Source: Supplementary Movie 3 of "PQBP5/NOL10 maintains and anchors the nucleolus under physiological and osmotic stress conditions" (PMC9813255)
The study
The authors examine the molecular shape and behaviour of PQBP5, where it lies in the nucleolus, and its role there in normal, osmotically stressed and polyglutamine-disease conditions.

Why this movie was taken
It is one of three high-speed atomic force microscopy (AFM) movies of purified protein; no cells are shown. Human His-tagged PQBP5, made in E. coli, was put on mica and scanned in tapping mode in 20 mM Tris-HCl, pH 7.5. Sequence programs predict a disordered region at its C-terminal end. The sample also contains small RNAs carried over from the bacteria, and this is the second of two movies of PQBP5 with RNA. There is no fluorescent label: the image is surface topography, and brighter orange presumably means higher. One panel, 80 by 64 pixels, 137 frames. The authors scored images at 1 s intervals, but the interval between frames of this file is not stated. There is no printed clock or scale bar, and nothing in the frames labels which object is protein and which is RNA.

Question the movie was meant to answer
How does the shape of a single PQBP5 molecule behave over time, and how does the molecule relate to RNA lying nearby?

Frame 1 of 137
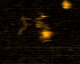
PQBP5/NOL10 is a nucleolar protein. Its yeast relative, Enp2, works in the machinery that processes small-subunit ribosomal RNA, so contact with RNA is expected of this family. Its N-terminal part is predicted to fold into compact WD40 repeats, whereas the C-terminal end is predicted to be disordered, with no single stable shape and therefore free to sample many conformations and possible partners. Here purified protein and carried-over bacterial RNA rest on mica, and the movie asks how far one molecule's flexible part moves and whether it engages nearby RNA.

At the start, the central molecule is probably PQBP5 with its folded part compact and its disordered part extended: a tall globule sits at one end of a lower, ragged region that reaches well away from it. That region is broken into streaks offset from one scan line to the next, which suggests that the chain moves faster than the tip can trace it. The thin, bent strand beside it is low and traced fairly continuously, so it is more likely RNA held along the mica. A narrow gap still separates the two, with no clear contact. The isolated tall globule farther away could be another folded protein without a visible tail. These identities rest on shape and height alone.

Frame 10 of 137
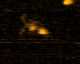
PQBP5's flexible part is searching the space around an almost anchored folded globule, and by the end of this interval it has reached the RNA. The chain first lies ragged and close to the globule, then reaches far out in a broken arc, swings back beside the strand's upper arm, and gathers at its far end into a second raised lobe joined to the globule by a low, thin linker. So the earlier picture of one globule with a shapeless tail needs adjusting: the mobile region can condense, probably as a transient compact coil, although a second folded domain or another protein is possible.

This lobe then moves in against the RNA's bend, with low material bridging the gap, and the main globule shifts slightly toward it. The RNA barely moves, which fits a strand held on mica while the protein does the searching. Weak, reversible attraction between basic residues and RNA phosphate is a plausible cause, but so brief a contact could also be chance overlap or tip broadening.

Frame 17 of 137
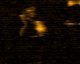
PQBP5's flexible part keeps hold of the RNA, or stays right against it, through this whole interval while its condensed lobe comes and goes. The lobe first draws back against the main globule, but ragged material still reaches the RNA's bend. The two lobes form one elongated mass, then separate again. The mobile lobe returns to the bend and swells over it, blurring the upper arm. By the end no distinct lobe remains there: low, broken material lies around the RNA's upper end, and the main globule is stretched toward it, with only a faint possible link between them.

A disordered chain repeatedly collapsing and expanding while some segment stays near the RNA would explain this. Low material joins globule and RNA in every frame, so the cycling is in the chain's shape rather than in clear release and rebinding. This still does not prove attraction: the globule sits so close to the RNA that a tethered chain would often overlap it by chance. The RNA's lower arm and bend hold their place, so the protein does most of the moving. The ragged patch could instead include a loosened RNA end. The distant globule also shifts and lengthens, so it may be mobile or joined by another molecule.

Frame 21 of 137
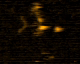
PQBP5's flexible part first spans the gap to the RNA, then lets go of its upper end and swings away. The faint link suspected earlier becomes a low, nearly continuous arc from the globule to the RNA's upper arm, then a broader, ragged band. The chain then pulls clear and ends as a broken, beaded tail beyond a small raised lobe, as if parts of it condense while the rest stays extended. The RNA's upper arm reappears as a thin strand, so the ragged patch was probably mostly protein, not a loosened RNA end.

As that contact breaks, low streaks briefly join the globule to the RNA near its bend, then fade. They may be a second flexible segment touching the RNA, but they run along the scan lines, so fast motion or noise could contribute. Several weak contacts would allow such quick exchange. The RNA's bend sharpens slightly, so it is not wholly rigid.

A compact globule, perhaps another protein, also settles beside PQBP5 without visibly joining it.

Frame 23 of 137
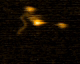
PQBP5's flexible part condenses at both ends and returns to the RNA's upper end. The small raised lobe near the main globule disappears as that globule becomes broader and taller, so it probably folded back onto it. The ragged outer end stays extended at first, joined to the globule only by scattered streaks, then gathers into a compact lobe as it moves toward the RNA. Low, streaky material still fans from the main globule toward the RNA's upper arm, which suggests that part of the chain remains mobile.

The RNA's upper arm first stands more upright, then seems to continue as a low, curved band to just below the lobe. A loose RNA end may have swung toward the protein, or a thin protein segment may lie against it; height alone cannot separate these. Contact with the RNA might help the chain compact, but collapse could come first.

The streaks near the RNA's bend do not persist, weakening the case for a second contact there. The neighbouring globule and PQBP5 move apart, supporting its being a separate molecule.

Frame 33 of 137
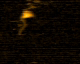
PQBP5 moves its whole body onto the RNA, so the globule I called almost anchored is only loosely held on mica. Its flexible part makes contact first: the outer lobe settles against the RNA's upper end while the main globule reaches the bend, briefly closing a loop between protein and RNA. The lobe then spreads into ragged streaks with material crossing to the upper arm, recondenses beside the globule and leaves the RNA nearly free. The globule next lies against the RNA's flank, split by a sideways jump during the scan, with the lobe still separate beyond the RNA's tip. One frame later its old site is empty and one large globule caps the RNA's upper end, with a broken chain trailing beyond it.

The RNA's lower end stays put, so this is not stage drift. The capping body is as tall as the main globule has been throughout, clearly taller than the outer lobe ever becomes, so it is most likely the folded part itself rather than a lobe left behind by a lost globule. Probably the folded part let go of the mica and was caught by the RNA after repeated weak contacts, although tip pushing could have helped.

The neighbouring globule vanishes early without affecting PQBP5, further evidence that it was separate.

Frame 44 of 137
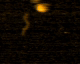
PQBP5 lingers at the RNA's upper end for about five frames, then lets go and drifts off as one body, so the capture I inferred was temporary. The globule first slips just beyond the tip, with its chain trailing away from the RNA but low material still joining the two, at one point as a broad, ragged patch. The link then thins and breaks, and the globule moves sideways over several frames. The RNA moves much less, so image drift cannot explain the separation.

Release is not clean: a thin, low bridge briefly reappears at the RNA's upper end, and later broken streaks reach back toward it, but neither remains at the end. These are probably flexible segments rebinding weakly, although tip broadening or fast motion could mimic them. Meanwhile the chain shortens into a low stub beyond the globule, probably by partial compaction, though it may also extend past the scanned area.

The uncovered RNA is a continuous S-shaped strand. Its free end hooks toward the protein, then straightens once the bridge is gone, which hints at a slight pull. Scattered streaks beside the RNA appear only briefly, probably another loose molecule passing by.

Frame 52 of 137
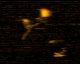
PQBP5's flexible part swings back and rebinds the RNA while its folded globule stays well away, so the chain can bridge the gap without the whole molecule moving. The globule and RNA shift together slightly, which is mostly image drift. The chain first fans out ragged beside the globule and runs to the edge of the scan, so the shortening I called compaction was probably chain lying out of view. It then sweeps toward the RNA, and a compact lobe appears on the RNA's upper end, joined to the globule by low bands.

The lobe stays there as the links rearrange: the upper bands break up, and a branch from the RNA's middle points toward the globule, nearly meeting it. Because the approaching chain had no comparable lobe, contact may help it condense, though a folded RNA end or newly landed molecule could look similar. The RNA's bend sharpens before contact, so pulling need not explain it. Streaks elsewhere are probably loose molecules.

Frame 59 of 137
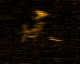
PQBP5's flexible part holds the RNA's upper end for several frames, then hands its contact down the strand without a frame of clear release, so its contact site is not fixed. At first the compact lobe stays on the RNA while the link to the globule changes from a broad, ragged sheet to a thin, low arc. The lobe then comes off as a spread mass between the two molecules, still joined to the RNA by low material, leaving the upper arm as a thin strand. This makes the lobe more likely condensed protein than a folded RNA end. The released chain stretches into a zigzag along the RNA, reaching its lower arm, and finally lies across its bend. Exchange among several weak contacts would explain this, since one segment can let go while another holds. The lobe's spreading on release fits RNA contact helping it stay compact, without proving it.

In the last frame the globule itself becomes lower and breaks into offset streaks. It has probably loosened from the mica and moved during the scan; partial unfolding is possible but unproven.

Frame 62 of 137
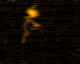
PQBP5 grips the RNA with a condensed lobe of its flexible part, then its folded globule follows onto the strand, repeating the earlier sequence of chain first, body second. The spread chain gathers into a compact lobe over the RNA's bend and stays there for two frames, while the globule keeps its distance, linked only by ragged, low material. The lobe then disappears as the globule, now large and rounded, reaches the RNA's upper end. The released chain probably rejoined the globule in part, since a broken segment still fans out beside the RNA and a short stub projects from the globule's far side.

The globule regains its height within one frame, so its earlier breakup was more likely motion during the scan than unfolding.

The RNA's lower end stays put, but its bend opens and a thin strand now runs up to the globule. The RNA may have been straightened by a weak pull, or protein chain may lie along it and make it look longer.

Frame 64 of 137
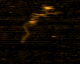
PQBP5 leaves the RNA's upper end almost at once, but its flexible part keeps hold, so this second capture of the whole body was even shorter than the first. The large globule gives way to a ladder of broken streaks beside the RNA's upper arm, too mobile to trace. These then resolve into a stretched molecule, with a raised lobe at the far end, low zigzag bands between, and a second compact lobe at the RNA's tip. The large globule was therefore probably folded domain and collapsed chain together, now pulled apart again. The far lobe is the taller and so likely the folded domain, but it is lower than the globule usually is, so their identities could be swapped.

A side branch beside the far lobe may be another free segment or chain caught mid-movement.

The RNA's lower end stays put while its bend returns, so its straightening was temporary. Recoil from a weak pull fits, but protein lying along the strand and then leaving would look similar.

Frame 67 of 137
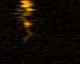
PQBP5 keeps its flexible part on or close to the RNA while its folded globule swings to a new position, as if the contact acts as a loose tether. The lobe at the RNA's tip first spreads into a ragged sheet beside it, as the far lobe becomes taller and broader. That supports the far lobe being the folded domain, perhaps with some chain collapsed onto it. The sheet then thins to a low arc reaching the RNA's upper end, and within one frame the globule lies beyond that end, roughly in line with the strand. A compact lobe now sits on the RNA's upper arm, joined to the globule by broken, low material.

The lobe probably condensed from chain already touching the RNA. However, a raised patch appeared off the strand near the bend just beforehand, so a preformed lobe or a passing molecule could have landed instead.

The RNA's bend and lower end shift only slightly, so the protein did most of the moving. The globule now reaches the scan edge, so its full size is uncertain.

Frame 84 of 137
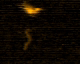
PQBP5's condensed lobe holds the RNA's upper arm for a few more frames, then peels off whole while still attached to its globule. The link to the globule first spreads into ragged bands. The lobe then breaks into a ragged fan touching only the RNA's tip, and one frame later a compact lobe lies clear of the strand, joined to the globule by a low link, with the RNA bare. So the lobe is most likely PQBP5's own chain, not a separate molecule, and release comes from the chain letting go; the folded globule makes only a sideways excursion.

Once free, the chain folds back against the globule, reaches out again as a beaded arm with a lobe at its end that no longer meets the RNA, and is drawn in or lost beyond the scan edge. It ends as one tall mass that partly reopens as a side lobe and ragged fringe. These changes need no RNA contact, so RNA may stabilise compaction but is not required for it. A brief streak near the RNA's tip is too isolated to call a rebinding.

The RNA's bend changes from frame to frame but is about as sharp bound as free, so there is no sign that contact buckles it. The RNA also slides along the scan, mostly by image drift, which widens the gap.

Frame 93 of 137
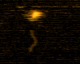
PQBP5 stays off the RNA through this interval, with its flexible part held close to the folded globule and repeatedly rearranging around it. The side lobe first merges into a taller mass, then ragged material spreads along the opposite flank. A distinct lobe next appears on the side facing the RNA and is gone one frame later, leaving a broad, streaky fringe. The molecule ends fairly compact, still fringed. Such quick changes fit a disordered chain folding back and loosening through weak contacts with its own globule or the mica, and they strengthen the case that compaction does not need RNA.

Brief streaks cross part of the gap, perhaps a reaching segment, but they follow the scan lines and do not persist, so no rebinding is shown. Both molecules shift together, mostly through drift, although the gap narrows somewhat. The bare RNA's upper end keeps changing its curve, so the strand flexes on the mica without help from the protein.

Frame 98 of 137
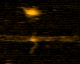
PQBP5 still does not clearly rebind the RNA; its flexible part stays folded near the globule and alternates between opening and closing. Two comparably tall lobes appear side by side, merge into one compact mass with almost no fringe, split into stacked lobes with loose material on the side away from the RNA, then close again. By the end the body is elongated, with a thin wisp pointing away from the RNA and low fragments on the side facing it. The lobes are probably the folded domain and condensed chain, held by weak, reversible contacts, although motion between scan lines could also split one body.

The RNA stays in place while its free upper end changes curve without visible protein contact. In the last frame a raised spot appears on its upper arm, but a scan disturbance crosses the whole field there and adds apparent height. A small molecule may have landed, but no link to PQBP5 is visible, so I would not call this binding yet.

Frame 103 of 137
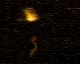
PQBP5 keeps its flexible part folded around the globule without reaching the RNA, and the body reorganises from frame to frame. Two touching lobes first lie side by side, then form an upright mass with a ragged flank, separate into stacked lobes and blur together again. By the end one tall, compact peak lies on the side facing the RNA, with lower, broken material on the far side. The peak is probably the folded domain, perhaps with some chain packed onto it, while the rest of the chain stays loose. Its extra height appears in only one frame, so stable compaction is not shown.

The raised spot on the RNA disappears immediately, leaving a bare strand, so it was scan disturbance or a very brief visitor, not lasting binding. The RNA's upper end still changes its curve on its own. Both molecules drift the same way, the protein slightly farther, which narrows the gap a little, but no bridge forms. A raised object at the scan edge lasts one frame, probably a loose molecule passing.

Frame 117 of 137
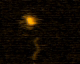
PQBP5 keeps its folded part compact while its flexible part moves around it as a low, changing fringe, first toward the RNA and then back to the far side. The tall peak is lost at once, so that packing was momentary. The body then lies elongated with little fringe, before a low arc reaches partway toward the RNA, breaks into fragments and returns as a broader lobe. Next a raised lobe stands up on the side away from the RNA while a thin skirt remains on the near side, and for a few frames the loose material sits mostly on that far side or around both. By the end a compact core sits inside a faint halo on nearly all sides, as expected if the chain samples many positions faster than the tip can trace it, although tip motion may add to the streaking. The chain therefore shows no lasting preference for the RNA here.

None of these extensions bridges the gap. Both molecules drift the same way, the protein a little farther, so the RNA is slightly closer but still unbound. Its free end bends and straightens again without contact. Scattered streaks beside PQBP5 and near the RNA's lower end last one frame, probably loose molecules, though the former could include a brief chain excursion.

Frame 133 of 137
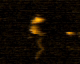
PQBP5's flexible part searches almost all the way around its folded globule and reaches the RNA again, for the first time in this long unbound period. For most of the interval the chain is on the side away from the RNA or out to the flank: it forms a small outer lobe that draws nearer the globule, bows sideways, loosens into a wide, ragged fan, stretches as a tail and gathers against the flank. It then sweeps round as an arc to the RNA-facing side and runs through a lobe down to the strand's upper end, where low material meets the tip. One frame later the lobe has become larger and streaky between globule and RNA, with only a hairline gap left below it.

This path suits an undirected search that happens to find the RNA. The contact is brief and low, so overlap or tip broadening cannot be excluded. The lobe is probably recondensed chain. The globule moves farther than the RNA and becomes lower and wedge-shaped, so the whole body may be rearranging. Loose molecules appear more often nearby, so one could have joined the lobe. The RNA's bend sharpens before the contact, again without protein touching it.

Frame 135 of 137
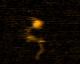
PQBP5's flexible part grips the RNA's upper end again, bridging the gap in both new frames, so the touch before the hairline gap was not a one-frame accident. The large lobe in the gap first loosens into low, broken streaks spanning from the globule to the strand's tip. The chain then bows sideways into a ragged arc, with a smaller lobe beside the tip and low material running onto it. A raised streak persists at the junction in both bridged frames, but the lobe's flat lower edge suggests the chain moved between scan lines, so the grip is probably still dynamic.

The lobe unravelling while the globule becomes taller and then rounder suits one chain being redistributed, which weakens the idea that a loose molecule joined it. The globule moves toward the RNA, whose lower end stays put. The chain may be drawing it in, though diffusion could do the same. A short wisp on the globule's far side may be another free segment. The RNA's bend relaxes as contact forms, but it has done so unaided before.

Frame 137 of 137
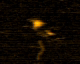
PQBP5's flexible part holds the RNA's upper end for one more frame, then lets go, so this last contact covers only a few frames, much less than the longest earlier stretch of more than twenty. The chain swings from its sideways bow into a nearly straight, beaded link, opening into a ragged fan over the strand's tip. By the final frame it has swept to the other side of the RNA and partly gathered into a small raised lobe, leaving the tip bare across a clear gap. A sharp streak on the RNA's bend while bridged may be a chain segment touching lower down, but it covers few scan lines and vanishes.

The globule barely moves during contact or release, so there is no further sign of the chain drawing it in. The wisp on its far side persists, which supports a second free segment. The RNA keeps its gentle curve throughout. The movie thus ends with a compact body, a restless chain and RNA contact that is repeated and reversible, but of very uneven duration.

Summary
PQBP5 behaves as a compact body, probably its predicted WD40 fold, carrying a restless chain, probably its disordered C-terminal end. Times are frame numbers because the interval is unknown. The chain starts extended (frame 1) and first bridges to the RNA at frame 8. Low material then joins the two almost continuously to frame 37, apart from brief breaks near frames 22 and 31. Twice the whole body follows onto the RNA's upper end: it lingers there for about five frames from frame 33, but caps it in only one at frame 62. After a free spell (40–48), the chain holds the RNA for 23 consecutive frames (49–71), moving its contact along the strand. A compact lobe then comes off still attached to its globule (frame 72). For 60 frames (72–131) nothing bridges the gap: from about frame 78 the chain stays mostly folded near the body, then extends mainly away from the RNA from frame 118. It touches the RNA again at frames 132–136, with a hairline gap at 133, and is free at 137. The RNA flexes but remains one continuous strand, and its lower end moves mainly with image drift. Many weak contacts between chain and RNA would explain this exchange.

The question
The movie answers partly. It shows clearly that the molecule has no single shape: an extended chain (frame 1), one large mass (frame 33), lobes joined by low links (frame 64), an elongated body (frame 98) and a compact body with a separate lobe (frame 137). RNA is not needed for this. In the companion movie without RNA, a similar globule and chain also make separate lobes, in 35% of frames against 33% here.

The relation to RNA is reversible contact, bridged in about 40% of frames and often through a condensed lobe near the chain's far end. Some of it could be chance. With an imaginary strand placed at the same distance in the RNA-free movie, runs as long as the first contact (frames 8–20) appear in about 40% of placements. The longest run there is 16 frames, so the 23-frame hold suggests some stickiness, though the body also moved during it and the movies' intervals may differ. Specific binding is not shown: nothing is labelled, this is one pair, and tip broadening or overlap could mimic contact. Serious tip pushing is less likely, since for another disordered protein, PQBP-1, chain motion showed no bias from the scanning tip (PMC9776203).

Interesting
First, the chain touches RNA before the body arrives (frames 33, 62). It may catch RNA for the folded part, as in the "fly-casting" proposed for other disordered proteins, an idea that is hard to prove (PMC5016563). My confidence is low, with two events and the chain often near the RNA anyway. Deleting the C-terminal end should abolish capture; raising salt would test charge.

Second, the chain condenses into a lobe both on and off RNA (frames 52, 72, 137), and equally often without RNA. It may have a weakly sticky segment or a loosely folded second domain. I am fairly sure the lobe belongs to PQBP5, because at frame 72 it leaves the RNA still linked to the globule. Single-molecule FRET with and without RNA, plus segment deletions, would test what forms it.

Third, the RNA keeps a bend that sharpens and relaxes without contact, and is about as sharp bound as free. The strand in the companion RNA movie has a similar kink, so it may be built into this RNA, or both may show the same molecule. Here contact is mostly at the upper end, but there the globule sits at the opposite end, so nearness may decide the site more than a preferred end. Confidence is low. RNA-only AFM and defined RNAs with marked ends would help.

